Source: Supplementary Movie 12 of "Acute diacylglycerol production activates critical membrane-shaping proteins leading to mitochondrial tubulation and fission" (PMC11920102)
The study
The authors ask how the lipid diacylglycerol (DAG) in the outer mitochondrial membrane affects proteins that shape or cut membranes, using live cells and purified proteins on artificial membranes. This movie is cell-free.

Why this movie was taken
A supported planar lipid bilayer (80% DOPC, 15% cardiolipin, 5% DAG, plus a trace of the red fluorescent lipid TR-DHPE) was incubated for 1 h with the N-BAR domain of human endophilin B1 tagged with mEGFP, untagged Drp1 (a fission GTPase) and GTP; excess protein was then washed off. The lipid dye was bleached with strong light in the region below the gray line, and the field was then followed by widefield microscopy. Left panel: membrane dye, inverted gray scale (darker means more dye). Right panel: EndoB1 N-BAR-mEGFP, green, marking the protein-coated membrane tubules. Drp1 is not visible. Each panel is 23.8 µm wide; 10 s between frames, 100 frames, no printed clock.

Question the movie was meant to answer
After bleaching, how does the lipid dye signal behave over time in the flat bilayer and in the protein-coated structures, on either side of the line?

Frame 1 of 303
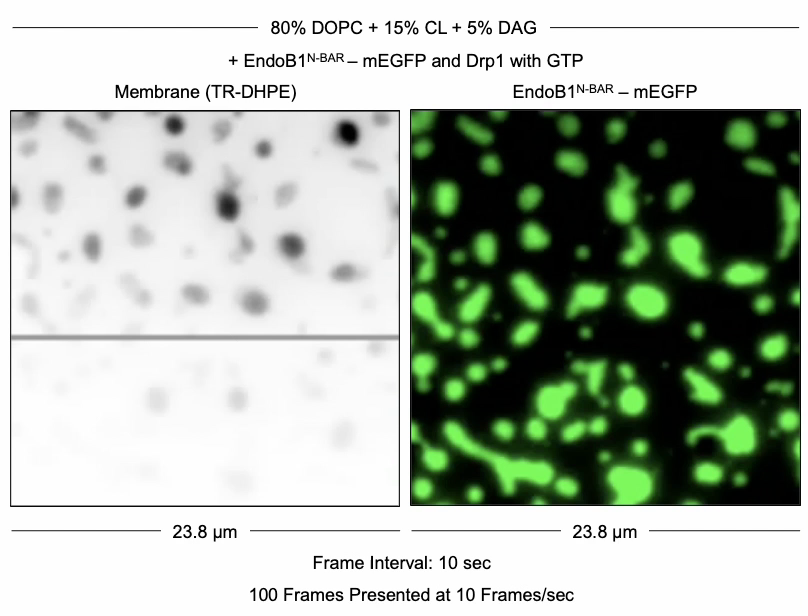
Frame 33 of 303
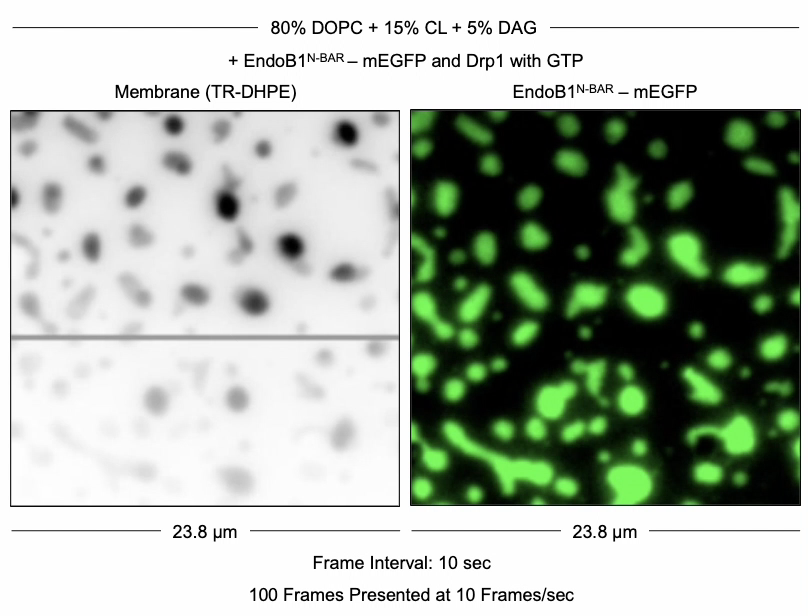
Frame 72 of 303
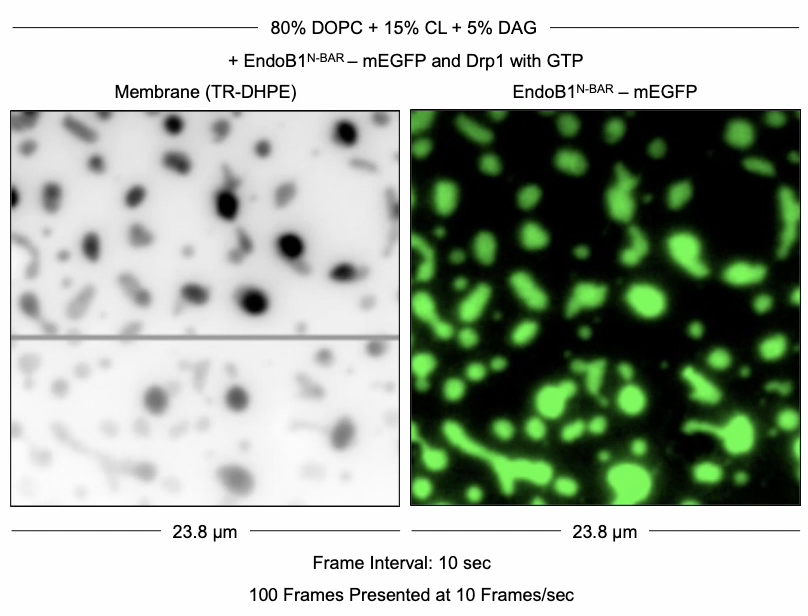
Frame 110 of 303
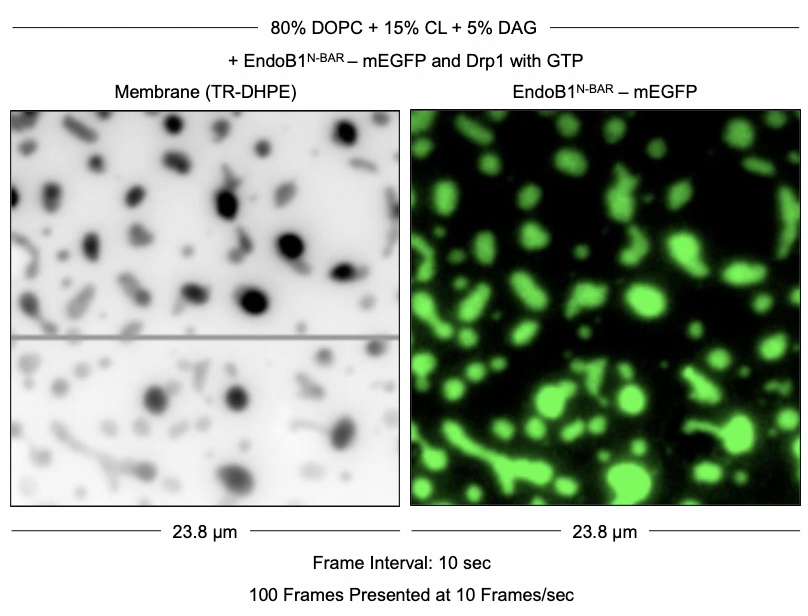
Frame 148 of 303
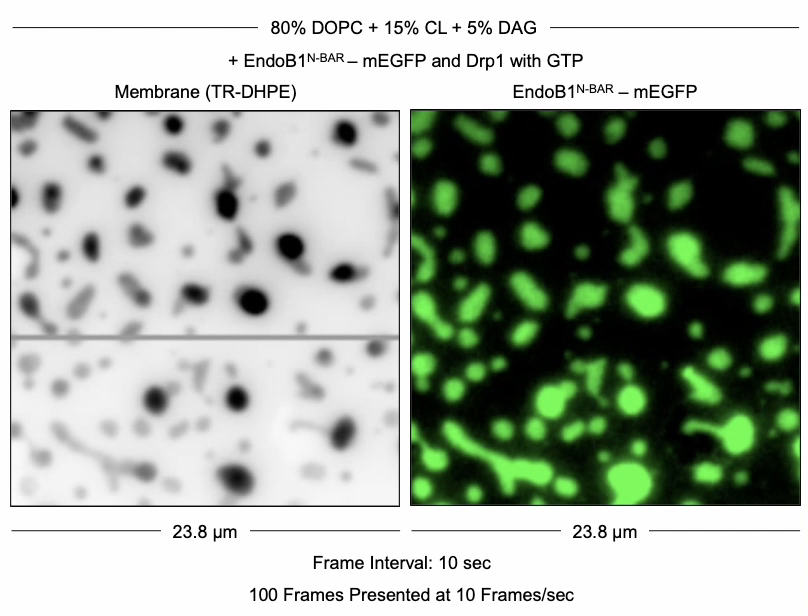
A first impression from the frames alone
Coated structures refill in step with the flat sheet despite prior Drp1 and GTP, so no severed population is evident. Seen: bodies and tubules of every size start nearly dye-free and gain dye gradually. From about frame 72 each keeps a roughly constant ratio to the sheet around it. No followed structure stays at its starting level, and no scission is seen. Known: Drp1 can constrict curved, cardiolipin-containing membrane using GTP, and a fully cut structure cannot exchange lipid by lateral diffusion. Inference: after 1 h with both proteins, most structures are still open to the bilayer. The N-BAR coat may shield the membrane from Drp1, Drp1 may constrict without cutting, or little active Drp1 or GTP may remain. The matched pace also means necks and coat do not limit lipid entry on this timescale.

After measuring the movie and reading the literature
Coated tubules stay connected despite Drp1 and GTP
After bleaching, 38 of 38 measured endophilin-B1-coated structures regained lipid dye roughly in proportion to the flat membrane around them, so none was seen to be fully cut off by the fission enzyme Drp1, as the paper itself reports; whether they trail the sheet by some tens of seconds is unresolved.

A fully cut tubule cannot exchange lipid with the sheet it grew from, so refilling after bleaching tests continuity. Two things the full claim needs are missing here: pre-bleach brightness, and a matched field without active Drp1. Within those limits the first reader's observation holds.

In the bleached half, 38 of 38 measured coated structures regain dye. Each one's excess over local background follows bare sheet measured well away, with r at least 0.968, while simulated severed objects have a slope of essentially zero. From frame 72, 37 of 37 keep their ratio to the local sheet within 12%. Drift is under half a pixel, and GFP does not rise with the dye. I conclude that most of these structures are still open to the bilayer, at about 90%. A severed minority inside a coiled bundle would be invisible, and the sheet below the line is still dimmer than above it at the end, so the paper's word 'complete' cannot be checked.

The second part of the inference, that necks and coat do not slow lipid entry, is weaker. Once early clipped frames are left out, a lag of 50 s or more fits best in 21 of 38 structures, against 13 of 120 bare-sheet patches and 1 of 32 structures in Movie 10, which lacks Drp1. This goes against the reader. Yet the lag falls to 7 of 35 when only early frames are used, changes with assumed display gamma, does not grow with structure size, and is contradicted by the curvature of the traces. Movie 10 even gives structures leading the sheet by about 60 s, which shows how large the bias is. I leave the lag unresolved and do not attribute it to Drp1.

As a control, Movie 10 shows refilling in 38 of 40 objects, but its shapes and display scaling differ and its ratios are not constant. Movie 11 has no bleach.

Why Drp1 fails to cut is untested in this movie. The paper reports the finding outright and offers coiling and competition for membrane. Its Supplementary Fig. 11f shows Drp1 and GTP cutting bare tubes and EndoB1 N-BAR preventing it. Endophilin's block of dynamin-driven fission was already known, and the contrast with the endophilin A2 lipid barrier is drawn by the authors.

Side points: Supplementary Fig. 11e time labels look tenfold short by eye, and its legend cites other movie numbers than the movie list. The main result is real and already reported.

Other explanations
1. Haze or sheet dye under objects fakes recovery. Against: excess over local background tracks distant sheet in 38 of 38. About 3%.
2. GFP bleed-through. Against: GFP flat to falling while dye rises many-fold. Under 1%.
3. A severed minority hidden in coiled bundles. Not excluded without pre-bleach amplitude. About 20% that some exists; about 5% that it is most tubules.
4. Severed pieces exchanging by re-fusion or hemifusion. No test in the movie. About 3%.
5. Drp1 or GTP inactive in this sample. For: no positive control in this field. Against: Fig. 11f top row cuts tubes within about 1-2 min with Drp1 and GTP, in another experiment. About 10% as the main reason.
6. Drp1 constricts without cutting, or narrow necks slow entry by tens of seconds. For: lag of 50 s or more in 21 of 38 vs 1 of 32 without Drp1. Against: window and gamma dependence, no relation of lag to size (Spearman -0.12, p 0.49), late/early slope below 1. About 20%.
7. The lag is a display or background artefact. For: same points, and negative shifts in Movie 10. About 60% as the source of the lag.

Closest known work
Nearest: PMC11920102 (source, opened): same movie, same conclusion. What is left as new: only the per-structure numbers and the unresolved lag.
PMC5663480 (opened): endophilin blocks dynamin-driven fission of tubules in vitro, dose-dependent. Same principle; dynamin instead of Drp1, and dynamin binds endophilin directly.
PMC5576516 (passages opened): endophilin A2 N-BAR scaffold slows lipid FRAP on pulled tubes. Same method, opposite result; tube from a vesicle, no Drp1.
PMC6286342 (passages opened): Drp1 with GTP alone severs tubes on supported templates; no endophilin.
PMC3465558 (abstract only): BAR scaffolds limit fission by helix insertion.

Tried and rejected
Non-recovering outliers in the bleached half: 0 of 38. Local ring background alone was suspected of haze, so distant sheet was added; the ring-driven lag fit gives 35 of 38 at 50 s or more, which I do not trust for the same reason. My first lag bound ('50 s or more disfavoured') is withdrawn after checks. Dye-to-GFP comparison between halves dropped: GFP clipped in 29% of lower-half pixels. First Movie 10 segmentation (67 objects) was poor and redone (40 objects). Exponential time constants ill-determined because recovery is unfinished. Movie 11 object counts fall from 60 to 29 while covered area grows, so they do not test scission. Tests that cannot be run here: pre-bleach amplitude, labelled or GTPase-dead Drp1, Drp1 without GTP, raw linear intensities.

